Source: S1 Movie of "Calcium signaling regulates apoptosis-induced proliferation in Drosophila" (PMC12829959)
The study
The authors work on eye-antennal imaginal discs of third-instar Drosophila larvae. They use ey-Gal4 to drive the cell-death gene hid together with the caspase inhibitor p35, which makes 'undead' cells, and ask whether calcium signalling takes part in how such tissue signals for growth.

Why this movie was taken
It is a control, with ey-Gal4 driving the reporter but without hid or p35. The disc was dissected and filmed live ex vivo in saline on a confocal microscope, one optical layer only. The cytosolic calcium sensor GCaMP6s (brighter when calcium rises) is expressed in the ey-Gal4 region. There is one panel, in false colour; no colour key is given, but blue appears to be low signal and green higher. The paper states 600 frames at 1 s intervals, 10 min in total. No clock, labels or scale bar are visible.

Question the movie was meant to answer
What does the GCaMP6s signal look like in a control disc over 10 min, and does it change in time or place?

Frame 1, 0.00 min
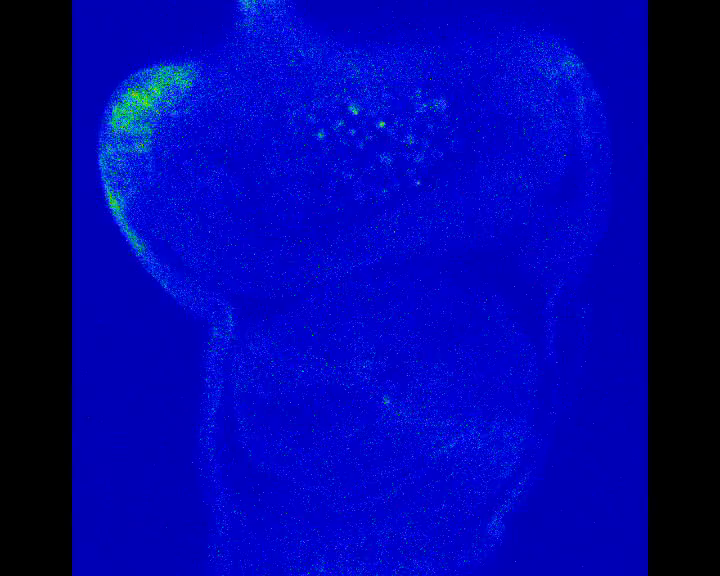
The eye-antennal disc is an epithelial sac that will form the adult eye, antenna and much of the head capsule: a folded, columnar disc proper beneath a thin, squamous peripodial layer. The broader lobe, with a stalk that is probably the optic stalk, is likely the eye part, and the narrower, curved-fold lobe the antennal part. In wing discs, slow calcium waves need ER release through IP3 receptors, the ER pump SERCA and gap junctions between neighbours (PMC4980486); eye discs may use the same machinery. Here ey-Gal4 drives GCaMP6s without hid or p35, so the movie asks how much calcium activity living eye tissue shows without undead cells.

At the start, most of the epithelium sits near baseline. GCaMP6s is high in a multicellular patch at one corner of the eye lobe and continues as a thin strip along that margin, probably in margin or peripodial cells. The patch spans many cells with graded edges, which would fit calcium shared between coupled neighbours, but stronger reporter expression or more tissue in the optical layer could look the same. Small scattered spots lie in the stalk half of the eye lobe, where retinal neurons differentiate first (PMC5922546), so they may be single cells, photoreceptor clusters or debris taken up by cells; one more spot lies in the antennal lobe. One frame cannot separate a transient from a steady level; change over time will.

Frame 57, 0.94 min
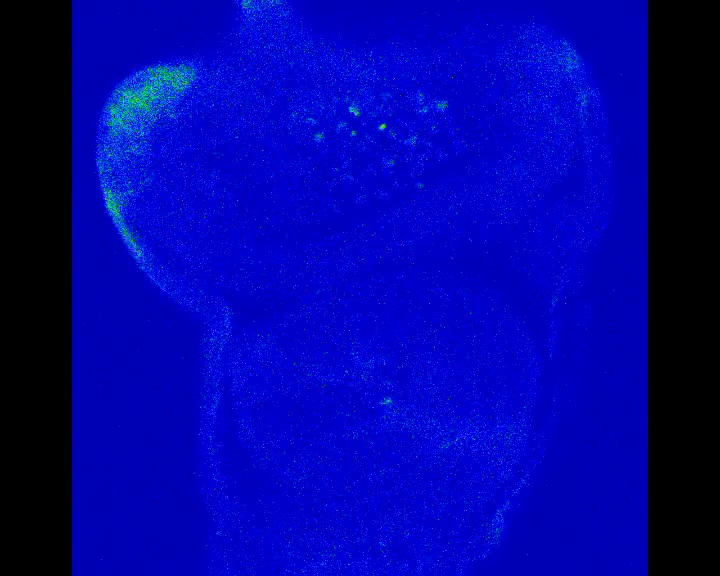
The control epithelium shows no wave and no clear new group of active cells, but calcium signal already shifts slowly within the bright tissue. In the corner patch, GCaMP6s eases in the brightest middle part while the part nearest the lobe's side brightens, so the patch becomes more even inside an unchanged outline. A small fall in cytosolic calcium beside a small rise would do this, and so would a slight tilt of the tissue through the optical layer; bleaching alone could not brighten any part. The strip along the eye-lobe margin dims and partly recovers, too weakly to call a spike.

In wing discs, local calcium bursts last about 44 s (PMC4980486), so a patch this persistent fits a sustained calcium level or locally strong reporter expression better than a brief transient. The scattered eye-lobe spots keep their arrangement; the brightest holds while several others weaken, one by about half, without any sharp rise and fall. That argues against brief single-cell spikes and leaves stable bright cells or cell remnants possible. The antennal lobe stays near baseline apart from its one spot, which brightens slightly.

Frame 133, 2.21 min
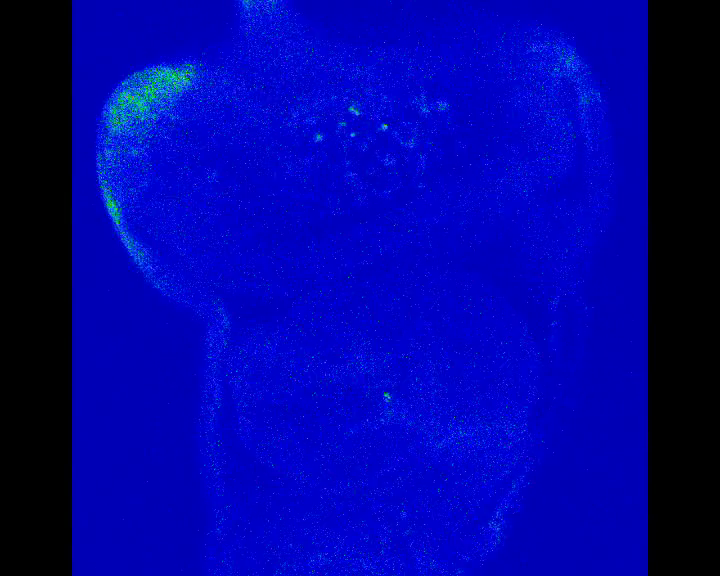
The control eye epithelium shows one faint local rise but still no calcium wave. At the outer edge of the eye-lobe corner opposite the bright patch, a small group of cells gains GCaMP6s from about 1.1 min, is brightest near 1.3 min and fades over the next half minute. The neighbouring tissue keeps its shape meanwhile, so a brief calcium rise in a few cells is plausible, although the signal is weak and a slight local shift could mimic it.

GCaMP6s stays high in the corner patch, with the same upper outline and graded inner edge, for more than two minutes in all, strengthening the case for sustained calcium or strong local reporter expression over a transient. Its side part continues to brighten, while the strip below it fades modestly at its far end with no front moving through it. The fainter eye-lobe spots continue a gradual loss and the brightest stays nearly constant. The optic stalk and the inner eye lobe also dim slowly, which bleaching or a slow shift of the tissue through the single optical layer would explain better than calcium falling everywhere at once. The antennal spot brightens until about 2.0 min, possibly a slow single-cell change.

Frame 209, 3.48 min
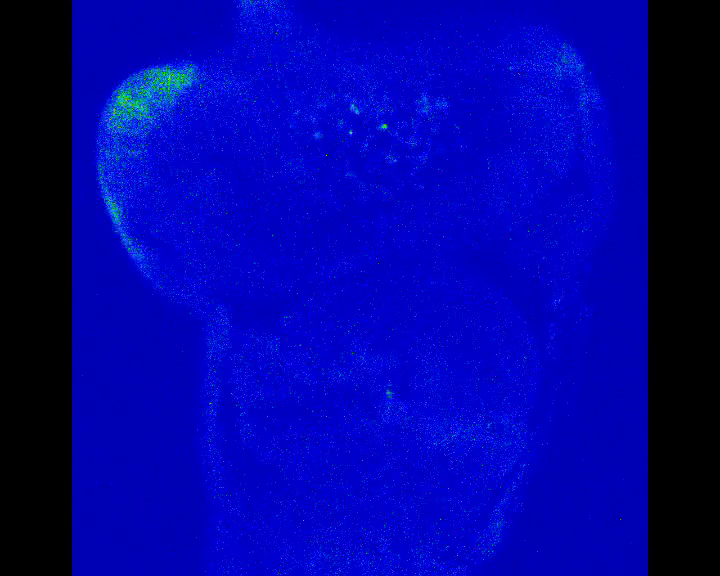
The control epithelium remains almost quiet: no wave crosses either lobe, and the only new signal is very small. Near 2.4 min a spot about the size of a cell, just inside the eye-lobe corner opposite the bright patch, brightens faintly and fades within about 20 s. That would fit a brief single-cell calcium rise. GCaMP6s stays high in the corner patch, which has now lasted about three and a half minutes. Its slow build-up on the lobe's side makes two brighter cores clear from about 2.8 min, within the same outline, while the margin strip gradually dims. Bleaching alone should dim both, so either calcium is changing slightly and differently in the two regions, or the tissue is tilting a little through the optical layer.

The second reading is favoured by the optic stalk, which keeps fading, and by the small eye-lobe spots, which shift together very slightly as one fades and the brightest stays strong. The antennal spot weakens from about 2.4 min, then partly returns by about 3.3 min. That could be a slow single-cell calcium change, but a small source moving in and out of focus would look the same. Neither local change spreads to neighbouring cells, so there is no sign here of calcium passing through gap junctions.

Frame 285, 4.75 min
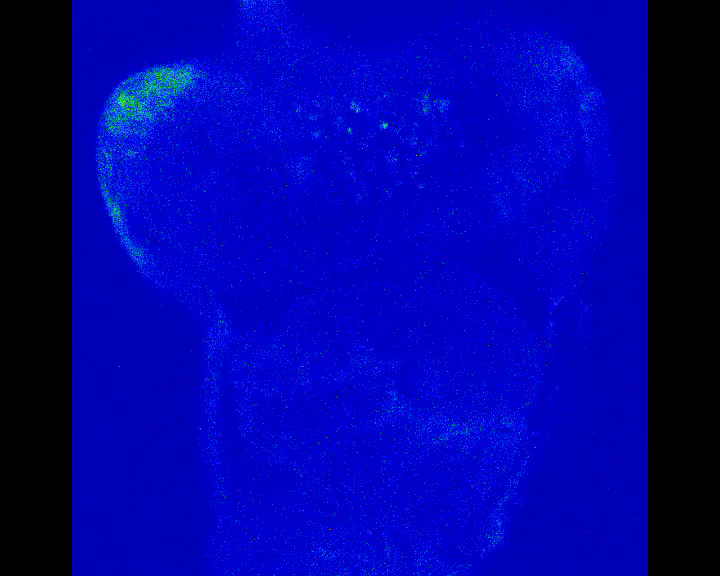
The control disc still generates no calcium wave, and most of its slow changes look more like tissue creeping through the optical layer than like signalling. One small exception is the cell-sized site just inside the corner opposite the bright patch, which brightens again from about 3.4 to 3.8 min without spreading. A repeat at one place fits a cell releasing calcium twice, though the signal is faint. GCaMP6s stays high in the corner patch, now for almost five minutes, and its side core continues to brighten. The patch's persistence fits sustained calcium or strong local reporter expression, while the margin strip below it dims and narrows with no front moving through it.

The antennal spot fades steadily from about 3.9 min and is almost lost by 4.8 min. From about 3.3 min a faint, diffuse patch a few cells wide becomes clearer inside the eye lobe and stays, without spreading, while the optic stalk keeps dimming. Calcium could be falling in one cell and rising weakly in a small group elsewhere, but opposite, gradual changes at distant sites are better explained by a slight focus drift. The scattered eye-lobe spots keep their places and show no clear single-cell spikes.

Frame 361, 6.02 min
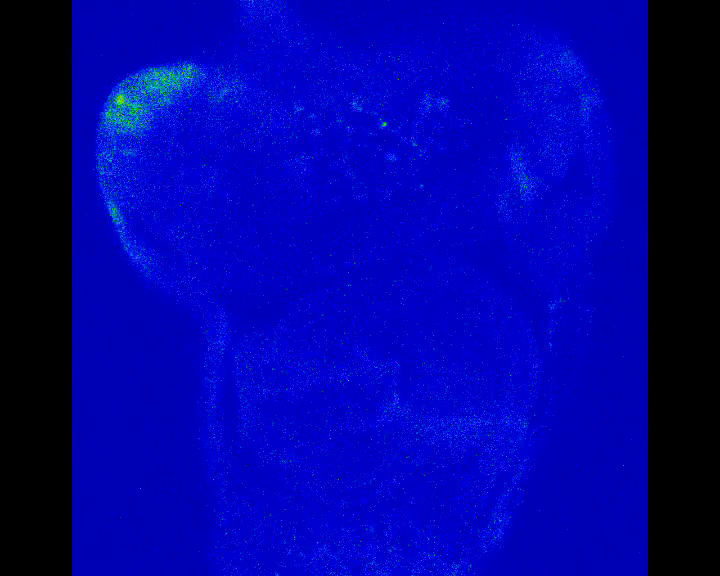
The control eye epithelium now shows its best candidate so far for a local calcium rise. On the side of the eye lobe opposite the corner patch, a narrow group, probably a few cells along a fold, goes from barely above baseline at 5.4 min to clearly brighter GCaMP6s by 5.6 min. It then holds a plateau and is still bright at 6.0 min. So fast an onset, while the tissue at that corner keeps its position, fits calcium entering the cytosol of these cells better than slow focus drift, although a small local tissue movement could still mimic it. The signal does not spread, so there is no intercellular wave.

A second, weaker group brightens just beyond the corner patch from about 5.7 to 6.1 min. The scattered spots go on losing signal slowly, with no joint drop at that moment, so a sudden focus shift is an unlikely cause. The corner patch remains high after six minutes and its side core is brighter than at any earlier time, whereas the strip keeps dimming; this divergence still fits either a slow local calcium rise or tilting tissue. The faint diffuse patch inside the eye lobe has partly faded.

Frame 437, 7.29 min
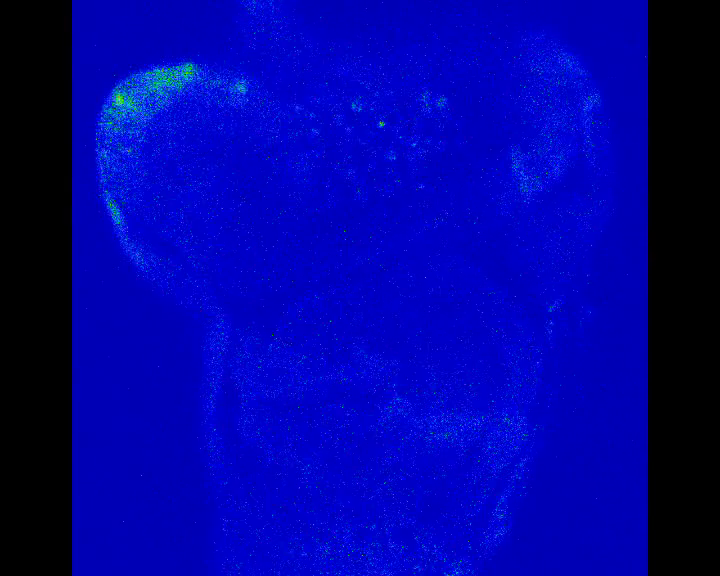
The control epithelium now shows several brief GCaMP6s rises but still no wave. The fold group keeps its plateau until about 6.1 min, loses roughly half of it by 6.3 min, then recovers partly near 6.7 min and again near 7.2 min, becoming more diffuse. Repeated partial rises about half a minute apart would fit cells releasing and clearing calcium in pulses, though the fold's changing outline keeps tissue movement possible.

Between 6.2 and 6.5 min two distant sites flare almost together. In the corner patch, a streak running inward from the side core brightens for about 15 s and fades by 6.5 min, with a much weaker return near 7.05 min. At the opposite corner of the eye lobe, a compact spot rises from 6.3 min, peaks near 6.5 min and is gone by 6.7 min. Nothing crosses the tissue between them, so they are probably independent local rises; a shared movement is possible but would have to spare the cells around each. The weak group just beyond the patch dims by 6.9 min, then a compact spot, perhaps one or a few cells, appears there sharply at 7.3 min. This looks like a new calcium rise. The other lobe stays near baseline.

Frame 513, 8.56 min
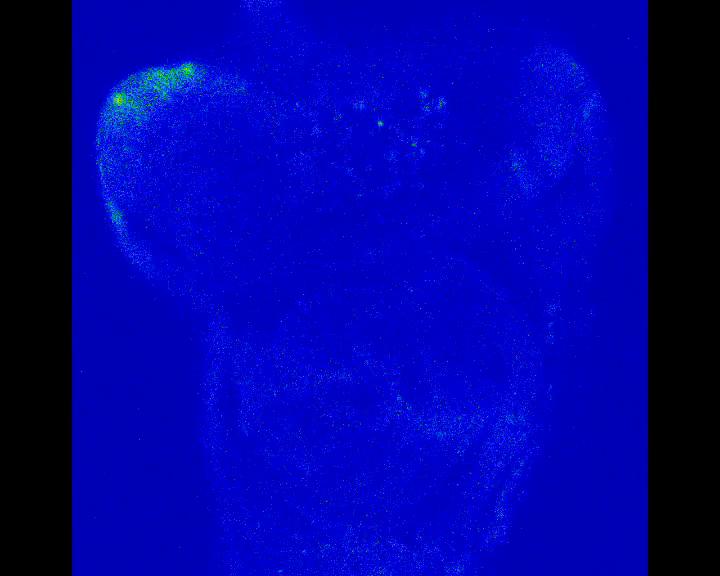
The control eye lobe now gives its clearest brief, local calcium transient, followed by a short relay between neighbouring cells. The compact group just beyond the corner patch, probably one or a few cells, reaches its highest GCaMP6s at about 7.5 min and is nearly back to its earlier level by 7.9 min, lasting about 24 s at half height. At 8.0 min a site between this group and the patch brightens, and about 7 s later the compact group itself rises again, more weakly, before both fade by 8.4 min. That order would fit calcium or IP3 passing a short way through gap junctions, but two cells firing independently would look the same.

A rise and fall over tens of seconds resembles the bursts of about 44 s in wing discs with reduced IP3 receptor (PMC4980486). However, wing-disc spikes in plain culture medium resist the inhibitor 2-APB and may not need IP3 receptors (PMC5317010), so the source here is open. Because the patch keeps its two bright cores throughout, tissue bobbing through the optical layer is a weaker explanation. A streak at the patch's inner edge also brightens for about 14 s near 8.4 min. The fold group opposite stays faint, and no wave forms.

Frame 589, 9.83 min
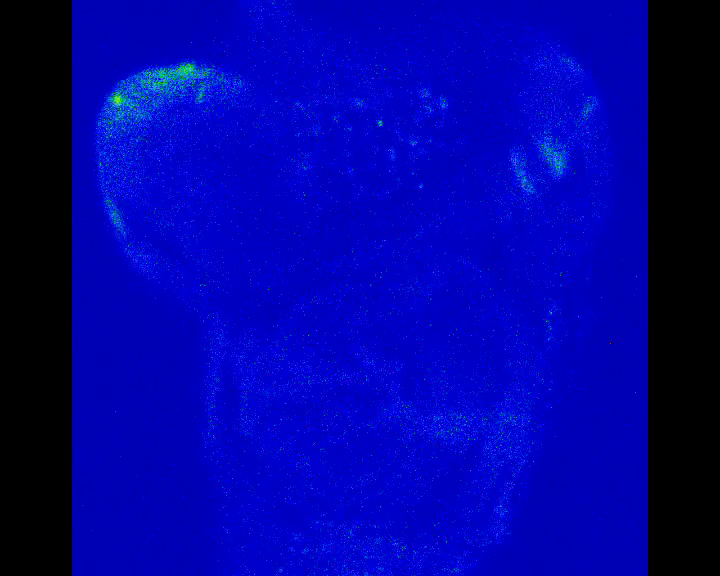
The control epithelium now shows a second local calcium rise at the fold opposite the corner patch, in two neighbouring groups of cells. The inner group strengthens slowly from about 8.7 min, climbs steeply after 9.1 min, is brightest near 9.4 min and then eases. The outer group, across a dim gap, begins to rise at about 9.1 min, reaches half its height some 13 s after the inner one and is brightest at 9.8 min. This staggered order would fit calcium release in one group followed by the other, perhaps through a shared trigger or gap junctions. However, no front crosses the gap, and diffuse signal around the outer group thins as it sharpens, so local fold movement remains possible. The steady corner patch argues against a whole-disc focus shift.

A short streak, perhaps one or a few cells, appears at the patch's inner edge at about 9.7 min. It lights first at its inner end and reaches the patch margin about 4 s later, as if calcium were travelling along one elongated cell or between close neighbours. It is still bright at 9.8 min. Over this period the control disc shows a lasting corner signal and several local rises, but no tissue-wide wave.

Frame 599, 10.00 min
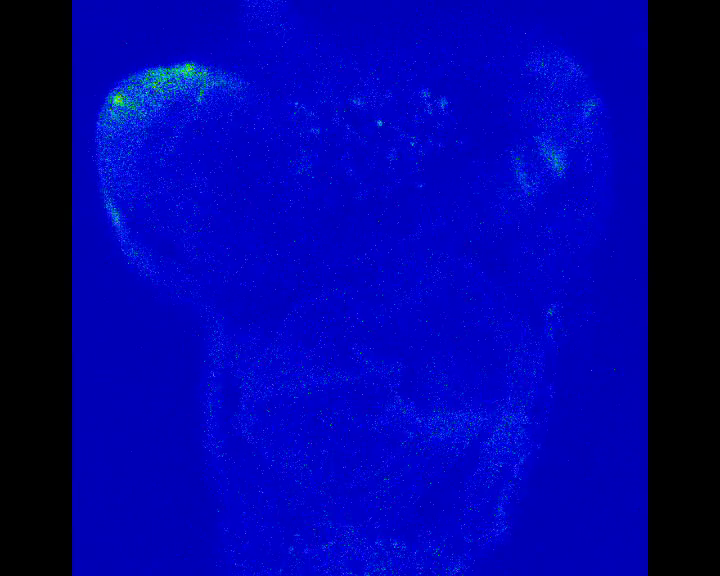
The control epithelium ends without a wave, as its last local calcium signals begin to decline. At the fold, the inner group has lost most of its GCaMP6s rise by 10.0 min, while the outer group eases from its peak but keeps more than half of its rise at the last frame. Calcium clearance by SERCA, started earlier in the inner group, would fit this staggered fall, but the fold sliding through the optical layer could also produce it.

The streak at the corner patch's inner edge is fully lit from its inner end to the margin by about 9.87 min. Its margin end then loses more than half its rise within about 8 s, while the inner end stays bright to the end. One or a few cells probably hold raised calcium there, clearing first at the margin; the complete fall is not recorded. The patch itself keeps both cores, which again points to sustained calcium or strong reporter expression. Without hid or p35, these last seconds show only local changes and no spreading signal.

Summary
The eye-antennal disc is a folded epithelial sac. In wing discs, slow calcium waves need IP3 receptors, SERCA and gap junctions (PMC4980486). In this control, GCaMP6s stayed near baseline across most of the tissue for ten minutes. A multicellular patch at one corner of the eye lobe was bright throughout; its side core roughly doubled in displayed brightness by about 8 min, while the strip below it, the optic stalk and the small eye-lobe spots dimmed slowly. An antennal spot was almost lost by 4.8 min. Local rises were small and brief: faint ones at the opposite corner near 1.3, 2.4 and 3.6 min; a fold group from 5.4 min that lost about half its rise by 6.3 min and partly returned twice; simultaneous flares in the patch and at the opposite corner at 6.2–6.7 min; and a compact group beside the patch that peaked near 7.5 min. Signal passed from a neighbouring site to that group over about 7 s near 8.0 min. Two fold groups rose in turn between 9.1 and 9.8 min; a streak at the patch's inner edge lit from its inner end to the margin near 9.8 min. No wave crossed either lobe.

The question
The control signal is mostly low, with a lasting bright corner patch and sparse local transients. It does change in time and place: the patch gathers toward the margin (0.00 versus 8.56 min), the fold brightens (6.02 and about 9.4–9.8 min), and a compact group rises and falls (7.3–7.9 min). Most local rises last about 12–45 s at half height and stay within a few cells. The movie answers clearly that no tissue-wide wave appears in this optical layer. The sharp, local rises are probably calcium, because adjacent tissue holds steady; the slow divergence of patch, strip and stalk may be bleaching plus tilt. Every frame is distinct, which fits the stated 1 s spacing, so only sub-second signals should be missed. Two limits remain: wing-disc waves in medium with fly extract recur about every 14 min (PMC4980486), longer than this movie, and in saline without extract no raised activity was seen in wing discs (PMC5317010), so a quiet disc in saline does not prove a quiet disc in the larva.

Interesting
1. The corner patch stays bright and gathers into two cores. The study's ey>p35 disc also has a bright corner patch and margin strip, with brief rises inside and around it, so this is unlikely to be an accident of one dissection. These cells may hold raised calcium or express more reporter. Persistence is certain; the cause is not. Co-expressing a calcium-insensitive red protein and taking a ratio through a z-stack would separate these, and an IP3-receptor knockdown would test store release.

2. Signal moves in short steps: between sites beside the patch (about 7 s), along the streak (about 4 s) and perhaps between the fold groups (about 13 s). Local coupling that fails to become a wave is possible; independent firing or, at the fold, sliding tissue is too. My confidence is moderate for brief calcium rises and low for coupling. Fast volume imaging with a membrane marker, then gap-junction (innexin) knockdown, would test it.

3. A cluster of small spots keeps its arrangement in the stalk half of the eye lobe, while many dim slowly. They could be single cells, photoreceptor clusters, haemocytes or remnants of naturally dying cells. Their lack of sharp rises argues against repeated spiking, but I cannot identify them. Staining the filmed disc for Elav, cleaved Dcp-1 and a haemocyte marker would help.

